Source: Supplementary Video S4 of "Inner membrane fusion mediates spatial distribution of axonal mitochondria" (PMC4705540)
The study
The authors film mitochondria in single motor neuron axons in the segmental nerves of dissected third-instar Drosophila larvae, track the movement and size of each one by image analysis, and ask whether local fusion and fission are related to how mitochondria are distributed along the axon.

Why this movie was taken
It is one of a set of example movies illustrating how events between or within individual mitochondria are recognised from tracks, size changes and visual cues. Mito-GFP (shown in white on black) labels mitochondria and is driven by SG26-Gal4, so that those of a single axon can be seen; the axon itself is not labelled. The genotype is not stated for this clip; it is probably control (SG26 > mitoGFP). Widefield fluorescence, 100× oil objective, single panel, one frame every 2 s. The number at lower left is time in seconds (718 to 1476, about 12.6 min). Scale bar 5 µm; the field is about 18 µm wide. Which side faces the cell body is not stated.

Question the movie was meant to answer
How do the mitochondria in this stretch of axon behave over time, in position, shape, size and number, and do any of them interact or change identity?

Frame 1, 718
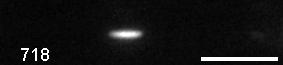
A larval motor neuron has to supply ATP and buffer calcium along an axon far longer than its cell body, and it does so with discrete mitochondria distributed along the process. In fly axons generally, kinesin-1, linked through Milton and Miro, carries mitochondria outward along microtubules, dynein carries them back, and many stay parked for long periods. Fusion (Marf on the outer membrane, Opa1 on the inner) and Drp1-driven fission can join or divide them, changing their size and number. The experiment follows individual organelles to ask whether such local events help set their distribution, so a track must separate true fusion or fission from mere passing, stretching or bending.

At this moment the stretch of axon holds one clear mitochondrion, a smooth rod about 2.3 µm long, lying along what is presumably the axon's axis. Its mito-GFP signal is continuous, with no constriction or gap that would suggest imminent division, though blur could hide two organelles abutting end to end. A very faint patch about 8–9 µm away may be a second mitochondrion, out of focus or weakly labelled. The axon between is unlabelled, so its darkness means only that no mitochondria are detected there. One frame cannot tell whether the rod is parked or moving.

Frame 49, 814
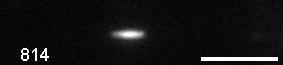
The mitochondrion is essentially parked. Between 718 and 814 s it rocks back and forth along the axon's axis by a few tenths of a micrometre, ending only about 0.2 µm nearer the faint patch. Moving mitochondria in fly larval motor axons typically travel at tenths of a micrometre per second or more, so sustained transport would have carried this one well away. The rocking probably reflects brief or opposed motor pulls on an organelle that is tethered or lacks sustained drive. Slight movement of the nerve is an alternative; the faint patch does not obviously shift in step, but it is too dim to settle this.

The organelle stays a single rod of roughly unchanged length. Its end away from the patch often looks thinner and dimmer, yet this varies without a progressive constriction, so tilt or focus could explain it and fission is not indicated. The patch stays in place across most of the interval, favouring a second, out-of-focus mitochondrion, though it is barely detectable by 814 s. I see no contact or fusion.

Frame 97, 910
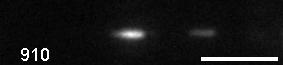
A second mitochondrion has entered this stretch of axon under what is almost certainly motor-driven transport. Its tip appears at the field's edge by 894 s, beyond the faint patch. By 910 s its leading end is about 5.6 µm further along, roughly 0.35 µm/s, far faster than the parked organelle's rocking and directed straight toward it. Kinesin-1 or dynein could be responsible, since the cell body side is unknown. It passes the patch without evident capture; the patch was still separate at 894 s, so the newcomer did not arise from it.

The traveller is about 1.8 µm long and carries no more than about a quarter of the resident's mito-GFP signal, being thinner, less filled or slightly out of focus.

A much fainter speck, probably a very small mitochondrion, runs ahead of it. The speck crosses from the patch to the resident between 896 and 908 s at about 0.55 µm/s, then is lost against it. The resident itself stays parked. Nearly 3 µm still separates it from the larger traveller: this is an approach, not yet contact or fusion.

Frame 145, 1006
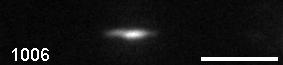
The travelling mitochondrion reaches the parked one by about 920 s and stops running. It then shuttles to and fro against it. A dim extension on the entry side shrinks by 934 s and returns at 940–942 s. After 952 s a dim segment protrudes on the far side instead, reaching furthest at 964–970 and 982–992 s and drawing back by up to about 1 µm between. The visitor has probably slid alongside on a neighbouring track, where opposed motors or an elastic tether repeatedly haul it back.

Contact does not prove fusion. Matrix GFP usually mixes within seconds once the inner membranes join, yet a bright–dim step persists, with a notch between the two by 992 s, and their joint signal is about the sum of both, favouring two overlapping organelles. From about 994 s a thin tail also extends about 0.5 µm from the resident's entry side; it could be the visitor's rear or resident matrix drawn out.

A very faint speck emerges on the far side by 920 s and leaves view by about 952 s, averaging 0.2 µm/s with pauses. It is probably the small mitochondrion that ran ahead of the visitor, having passed the resident.

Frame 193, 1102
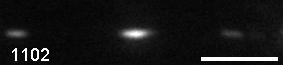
The visiting mitochondrion breaks free of the resident and resumes travel in its original direction. It first parts briefly, with a clear gap at 1012–1014 s, returns to contact, then separates for good at 1044–1046 s. It waits about 1 µm away until 1068 s, darts about 3.3 µm in 6 s (roughly 0.55 µm/s), then edges outward with two short reversals. Such switching between pause, run and reversal suggests intermittent and opposed motor engagement.

The leaver is shorter than on arrival, about 1.5 against 1.8 µm, but its total mito-GFP signal is nearly unchanged, so it has probably compacted without net matrix gain or loss. This favours side-by-side passage with identities kept; kiss-and-run with balanced exchange cannot be excluded. The resident keeps its thin entry-side tail after the visitor has gone, so the tail is not simply the visitor's rear.

Another mitochondrion, about 1.4 µm long and dimmer still, enters by 1090 s, runs at about 0.5 µm/s past the patch and pauses near 1098 s. A very faint speck also came from the patch by 1042 s, lingering a few micrometres from the resident.

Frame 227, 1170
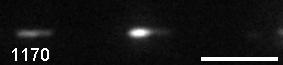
The second visitor repeats the first one's behaviour: it passes the resident, stalls, draws back, then runs on. It reaches the resident by 1114 s and emerges beyond it by 1120–1122 s. It stalls there as a separate organelle about 1.4 µm long, backs into contact at 1144–1146 s and again at 1158 s, then runs outward at about 0.35 µm/s. Its signal is about the same before and after, favouring passage over lasting fusion. By 1170 s it reaches the first visitor. The pair spans about 2.4 µm, less than their summed lengths, while their joint signal is about the sum of both, so they probably overlap.

The first visitor had also reversed, moving about 1.2 µm toward the resident by 1136 s, back out by 1158 s, and inward again. Alternating kinesin and dynein activity is likely.

The resident's tail lengthens from about 1.1 to 1.7 µm toward the patch as its bright body shortens. Matrix may be drawn into a thin tubule pulled by motors, or the tail may be another very dim organelle; no separation shows fission.

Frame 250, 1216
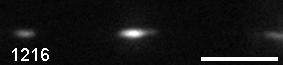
The two visitors overlap almost fully by 1176 s, then move on together at roughly 0.15–0.2 µm/s, and the dimmer one pulls ahead out of view by about 1182 s. Only a trailing end remains by 1186 s. At 1194–1196 s a single mitochondrion about 1.4 µm long jumps back about 1 µm and parks. Its mito-GFP signal matches the first visitor alone, and the signal that left matches the second, so the second has probably overtaken it on a parallel path. Their meeting therefore gave no evident lasting fusion, although brief exchange with matched contents cannot be excluded.

The resident holds still until about 1188 s. Its bright body then lengthens and dims at its peak while its tail shortens by about 0.5 µm, consistent with matrix flowing back from a continuous thin tail, though tilt could contribute. By 1216 s the body's far end has shifted about 0.4 µm away from the patch and the tail's tip about 1 µm.

Another mitochondrion, apparently lingering at the entry edge, advances to the faint patch's vicinity by 1216 s; overlap there is not yet evidence of fusion.

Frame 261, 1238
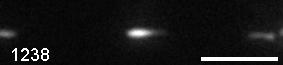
The parking of the remaining visitor proves temporary: it resumes its original direction, away from the resident, in short bursts separated by pauses. Its trailing end advances about 1.2 µm in 22 s, quickest at 1220–1224 s and again after 1234 s, and it is leaving view by 1238 s. Such stop-and-go probably reflects motors engaging intermittently.

The resident gives back about 0.4 µm of its earlier shift between 1220 and 1230 s, then holds. Its tail moves with it, further supporting one continuous or tethered organelle, with no separation to suggest fission.

The mitochondrion near the faint patch withdraws toward the entry edge by 1224 s, leaving the patch faintly detectable, so that overlap produced no lasting fusion. Between 1234 and 1238 s a dim mitochondrion about 1.7 µm long advances about 1.5 µm (0.35–0.4 µm/s) back across the patch's position, with another signal behind it at the edge. Two travellers probably entered close together, though division at the edge cannot be excluded.

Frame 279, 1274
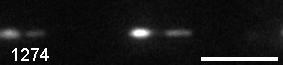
The inbound mitochondrion runs, slows and stops just short of the resident's body. It covers about 2.7 µm between 1244 and 1250 s (roughly 0.45 µm/s), pauses, steps inward about 1 µm, and holds from 1258 s with its leading end where the resident's thin tail had previously reached. The tail links them as a faint bridge, so tethering there is possible. But the traveller keeps its 1.7–1.8 µm length and dimness, giving no sign of matrix mixing.

On the far side, the second visitor has probably come back. At 1246 s the signal at the field's edge is brighter than one visitor alone; by 1250–1252 s a dim organelle like the second visitor has emerged, with a gap behind it. The first visitor then re-enters, and by 1262 s their joint signal equals both together. Between 1266 and 1274 s the rear part brightens by roughly another visitor's worth, so a further mitochondrion has probably entered behind, overlapping the first. By 1274 s the dim 1.3 µm organelle stands apart again. Overlap and parting explain this without fission.

The faint patch remains in place, and another mitochondrion lingers at the entry edge.

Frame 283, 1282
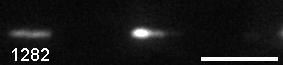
The stalled traveller restarts at once and runs into the resident, so any tether holding it was short-lived. Its trailing end advances about 1.6 µm in 8 s, at roughly 0.25 µm/s until 1280 s, then slows. The resident barely moves. Only a short dim segment still protrudes at 1282 s, suggesting that the traveller's front now overlaps the resident and is sliding alongside, as earlier visitors did. The faint tail uncovered behind it reaches about 2 µm from the resident's body, further than before the encounter, as if drawn out. The bright–dim step persists, so fusion is not shown.

On the far side, the visitors rejoin by 1276 s. The bright part dims and the dim part brightens until both look similar by 1280–1282 s, as a unit about 2.7 µm long. Matrix GFP would equalise this fast after fusion, but the total signal now corresponds to three mitochondria. One that overlapped the first visitor has probably slid forward over the second, shifting the brightness without mixing. A slight notch at 1280 s also favours separate organelles, so fusion is not shown here either.

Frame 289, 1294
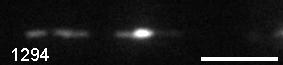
The unit beyond the resident parts again within 2 s, confirming that its brief evenness was not lasting fusion. A gap opens by 1284 s where the notch had been. The outer member, about 1.4 µm long, has the first visitor's length and signal. The inner one, about 1.7 µm long, carries roughly half as much again, matching the second visitor and the newcomer superimposed. This inner pair runs back toward the resident at roughly 0.2 µm/s, while the outer member pauses until 1290 s and then follows. From 1290 s the pair's front outpaces its rear and it lengthens to about 2.3 µm, probably as one organelle slides ahead of the other; stretching by motors against drag is less needed.

The inbound traveller stalls against the resident until 1288 s, then slips past: a dim segment emerges on the far side by 1292 s, protruding about 1.2 µm by 1294 s. The resident stays bright and in place, favouring sliding alongside. The thin thread on the entry side remains although the traveller has moved on, favouring the resident's own tail. Opposing traffic now faces off across about 1.7 µm.

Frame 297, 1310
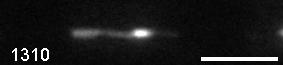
The mitochondria beyond the resident keep running back toward it and close on the inbound traveller, whose emergence has stalled. The rearmost, probably the first visitor, advances about 3 µm in 16 s (roughly 0.2 µm/s on average), in bursts separated by pauses, with one brief backward step. It looks continuous with the pair ahead at 1296 s, yet a gap has reopened by 1300 s and closes again by 1302 s, so the first join was not lasting fusion.

By 1304–1308 s the group spans only about 3 µm, with a faint notch at 1308 s, although its mito-GFP signal still equals three visitors. They probably overlap as the rear one catches up. By 1310 s the main body is about 2 µm long, with a dim bridge reaching the inbound segment, probably the dimmest member, the second visitor, sliding ahead. Fusion with compaction is not needed to explain this.

The inbound segment shifts only a few tenths of a micrometre until the bridge reaches it. The resident stays bright and parked despite opposing traffic, so neither its position nor its matrix signal suggests merging.

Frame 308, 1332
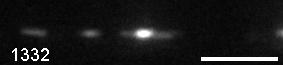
The crowded mitochondria unpack beside the resident, and lengths and mito-GFP signals can account for them as four visitors, so neither lasting fusion nor fission is needed. A gap breaks the bridge by 1314 s. On its outer side the signal matches the first visitor and the newcomer overlapped; on the resident's side it matches the inbound traveller plus the second visitor, which has probably slid across.

By 1322 s a dim unit about 3.8 µm long has pulled clear of the resident. By 1324 s it divides into an outward part and a segment about 1.8 µm long, with the inbound traveller's length and signal, which returns to contact the resident by 1328 s. The outward part has separated by 1330–1332 s into pieces of about 1.7 and 1.5 µm, probably the newcomer running outward at roughly 0.5 µm/s and the first visitor edging back, as opposing motors part them.

The resident stays bright and parked. Its entry side brightens from 1328 s as a dim organelle slides out there, while the traveller still flanks the other side. This is probably the second visitor, hidden against the resident since about 1320 s.

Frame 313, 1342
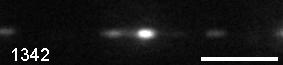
A dim mitochondrion pulls free of the resident and runs back toward the entry side. Its 1.3–1.4 µm length and low signal match the second visitor, which has probably slid past in reverse. It creeps until 1334 s, opens a gap by 1336 s, runs at about 0.45–0.5 µm/s until 1340 s, then slows to about 0.25 µm/s, as if motors engaged fully once tethering or drag was lost. The resident stays bright and essentially parked, arguing against lasting fusion.

A dim stub about 1 µm long remains on the resident's far side. It is probably the inbound traveller, partly overlapping the resident, since the 1.8 µm segment that returned there has not left. The leaver's smaller size therefore does not require fission beside the resident. The thin entry-side tail is uncovered again as the leaver goes, so it is neither the leaver nor carried off by it.

The outer mitochondrion runs outward at up to 0.7 µm/s, then stalls at the field's edge. The inner one, probably the first visitor, moves inward, pauses from 1334 to 1340 s, then jumps about 0.7 µm to meet the stub by 1342 s.

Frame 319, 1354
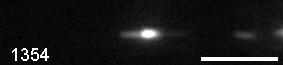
The inner mitochondrion, probably the first visitor, runs into the stub and the resident and begins to overlap them, repeating the earlier encounters from the opposite direction. Its outer end advances about 0.9 µm by 1346 s, then slows, totalling about 1.3 µm by 1354 s. The dim stretch beside the resident shortens from about 2.4 to 1.3 µm, so the visitor probably covers the stub as well as part of the resident. A faint notch at their junction is lost by 1350 s, but the bright–dim step persists and the joint signal is about the sum of the parts, so fusion is not shown. The entry-side tail stays thin and faint, now reaching more than 2 µm from the body. The resident shifts only about 0.2 µm toward the entry side, perhaps nudged or dragged.

The outer mitochondrion lingers until 1346 s, then leaves view by 1350 s. The one that left toward the entry side, probably the second visitor, keeps its 1.3–1.4 µm length and slows to about 0.15 µm/s, nearing the faint patch and closing on the mitochondrion still lingering at the entry edge.

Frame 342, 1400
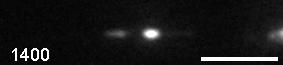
A mitochondrion overlapping the resident slides out on the entry side, again favouring passage over lasting fusion. A dim segment brightens there by 1362 s and has pulled free by 1370 s. At about 1.8 µm long it matches the inbound traveller in length and signal, so this is probably the former stub, not the visitor that has just arrived. It runs at about 0.2 µm/s and merges with the signal at the entry edge by about 1396 s. The second visitor reached that edge before it, at about 1360 s.

The newly arrived mitochondrion, probably the first visitor, stays on the far side. It is almost hidden against the resident at 1376–1378 s, pulls clear briefly at 1384 s as a segment about 1.4 µm long, returns to contact, and is about 1 µm away by 1400 s, reversing under opposed motors. The resident's bright body is now only about 1.2 µm long, while its thin tail reaches about 2.4 µm toward the patch.

A very faint speck, perhaps a small mitochondrion, comes in from the far side at about 0.33 µm/s (1376–1396 s) and reaches the first visitor.

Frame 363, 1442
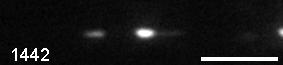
The far-side mitochondrion makes another approach to the resident, docks for nearly 30 s, then reverses and runs outward, again showing reversible contact rather than lasting fusion. It steps in about 0.9 µm within 2 s at 1402–1404 s and is in contact by about 1406–1408 s. It rocks by a few tenths of a micrometre until 1434 s, when the two probably overlap slightly. By 1442 s it has moved about 2.7 µm outward, fastest at the end (about 0.75 µm/s), opening a gap near 2 µm.

The leaver's length and signal still match the first visitor, arguing against a fragment of the resident and against net matrix transfer; a brief balanced kiss-and-run remains possible. The resident shifts about 0.35 µm the same way after 1434 s, its thin tail following, perhaps dragged through a transient tether.

The very faint speck that came in from the far side has probably passed both: one emerges along the resident's tail by about 1410 s and crosses to the entry edge by about 1428 s at roughly 0.35 µm/s. The tail stays in place as it goes. At the entry edge, the merged signal shrinks by 1406 s, so one organelle probably left view. The faint patch remains.

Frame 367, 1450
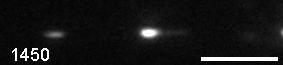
The mitochondrion leaving the resident keeps running outward, now clearly under sustained motor drive, first fast and then at less than half the speed. It covers about 2.6 µm in 8 s, at roughly 0.45 µm/s until 1446 s and about 0.2 µm/s after that, widening the gap to nearly 5 µm. Fewer engaged motors or local drag could explain the slowing. Its length stays near 1.3 µm and its matrix signal stays dim, further evidence that it left its encounter with the resident with its identity intact.

The resident gives back about 0.25–0.3 µm of its recent outward shift by 1446 s, then holds, with its tail moving along. This fits elastic recoil after a transient tether released, supporting the earlier guess of dragging. However, the organelle at the entry edge also retreats about 0.2 µm, so slight nerve movement may contribute. The faint patch is too dim to decide. No new contact, fusion or fission is visible.

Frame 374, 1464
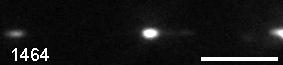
The departing mitochondrion keeps running outward, but its motor drive is intermittent. It covers about 2.5 µm in 14 s: it edges back slightly at 1454 s, resumes at about 0.2 µm/s, bursts to 0.5 µm/s at 1458–1460 s, then slows to about 0.1 µm/s near the field's edge. Shifting motor engagement or local drag could explain this. It keeps its length near 1.3 µm and its dim matrix signal.

At the entry edge, a bright mitochondrion creeps about 0.7 µm into view (roughly 0.05 µm/s). Its tapering, dimmer tip could be a narrow end or a second organelle starting to emerge from overlap.

The resident stays parked, moving only about 0.1 µm the opposite way, so nerve drift does not explain the other two movements. Its body is slightly more compact, while the faint tail's far end reaches about 0.3 µm further toward the patch. Stretch is possible, as is a separate dim organelle; no clear break shows fission. The patch is barely detectable.

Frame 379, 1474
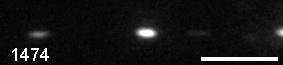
The resident's thin tail finally breaks, making this the strongest fission candidate so far. The tail still reaches the bright body at 1472 s, but by 1474 s a dim segment about 1.5 µm long lies across a gap near 2 µm. Its far end has jumped about 0.7 µm toward the patch, while the resident has sprung about 0.3 µm the other way and become slightly longer. Such opposite movement suggests that a tubule under tension gave way, probably pulled by motors. The segment carries only about 60% of the tail's mito-GFP signal, while the body gains a little and the total is unchanged, as if the near part of the tail snapped back into the body. In cultured mammalian cells, tension can pull out a thin mitochondrial tail that Drp1 then helps sever (PMC10998583). Release of a separate, tethered dim organelle remains possible, since no dividing neck is resolved.

The departing far-side mitochondrion has reversed, covering about 1.5 µm back toward the resident, quickest at 1464–1466 and 1472–1474 s. The organelle at the entry edge withdraws about 0.4 µm. These differing directions rule out nerve drift as the sole cause.

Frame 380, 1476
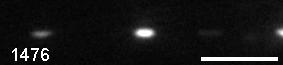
The freed segment is now a motor-driven mitochondrion in its own right. It runs about 0.7 µm further toward the faint patch in 2 s (roughly 0.35 µm/s), at about constant length, widening the gap from the resident to nearly 3 µm. The resident shifts only about 0.1 µm the other way, perhaps the last of its recoil, and the organelle at the entry edge barely moves, so nerve drift cannot explain the run.

The separation is therefore real, and fission of the tail is its likeliest cause. The segment resembles the visitors in length but holds less than half the signal of even the dimmest of them, as expected of a thin tubule, so a long-tethered visitor fits poorly; a separate, much thinner organelle cannot be excluded. The resident's bright body is now about 1.4 µm long, against 2.3 µm at the start, but most of that shortening came earlier, as the tail lengthened.

The far-side visitor continues its return, slowing to about 0.1 µm/s. The clip ends with the resident still parked amid two-way traffic, and with no lasting fusion demonstrated.

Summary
A motor axon distributes its mitochondria by combining parked organelles with motor-driven traffic, and this stretch shows both. One bright resident, about 2.3 µm long at 718 s, never undergoes sustained transport, although by 1400 s it has crept about 1.6 µm toward the faint patch. From about 894 s, three dimmer mitochondria 1.4–1.8 µm long enter past that patch, mostly running at 0.2–0.6 µm/s. They stall at the resident, shuttle against it and emerge on its far side (about 920–1046, 1114–1160 and 1276–1294 s). Probably a fourth joins from the far side by 1274 s. They then reverse and overlap one another (1276–1332 s), and two slide back past the resident (about 1328–1336 and 1356–1370 s), probably as kinesin and dynein alternate. A thin, dim tail appears on the resident during the first encounter and lengthens in steps from about 1 to 2.4 µm while the bright body shortens. At 1474 s it breaks, the resident recoils, and by 1476 s the freed segment is running toward the patch.

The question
The movie answers most of this. Position and number are clear: one resident stays while several visitors pass, pause and reverse, so local number changes mainly through traffic (1170, 1294, 1400 s). The resident's shape changes from a long rod (718 s) to a compact body with a tail (1400 s). Interactions are real but reversible: overlapping organelles separate again (1012–1014, 1044–1046, 1282–1284, 1368–1370 s), and their lengths and mito-GFP signals let most be recognised afterwards. Joined groups carry about the sum of their members' signals, so no lasting fusion is demonstrated, although kiss-and-run with balanced exchange cannot be excluded. The separation at 1472–1474 s is best explained as fission of the resident's tail; the study's supplement lists the clip as fission of a stationary mitochondrion, without my knowing which frames it means. Identities remain inferences whenever organelles overlap or leave view.

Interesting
1. The tail grows over about 8 min, and the body springs away when it breaks. It is probably a tubule bearing motor tension, as in the tension-driven tail fission seen in cultured cells (PMC10998583). Fairly confident of tension and continuity, less of the molecules. Test: outer-membrane and matrix labels with faster, super-resolution imaging, and Drp1 or Miro loss.

2. Visitors often stall or reverse at the resident. It may act as a docking site or obstacle, or share a site where microtubules or anchoring proteins halt traffic. Very small mitochondria pass it too, with less delay. The stalls are clear; their cause is not. Test: map stall positions with and without residents, with labelled microtubules and syntaphilin-like anchors or ER contacts.

3. Visitors keep their own signals through repeated contact, while the resident stays bright. Little net matrix transfer is likely, though balanced exchange between organelles with similar GFP concentration would be invisible. Test: photoactivate resident matrix GFP and follow its transfer in z-stacks, with and without Marf or Opa1.

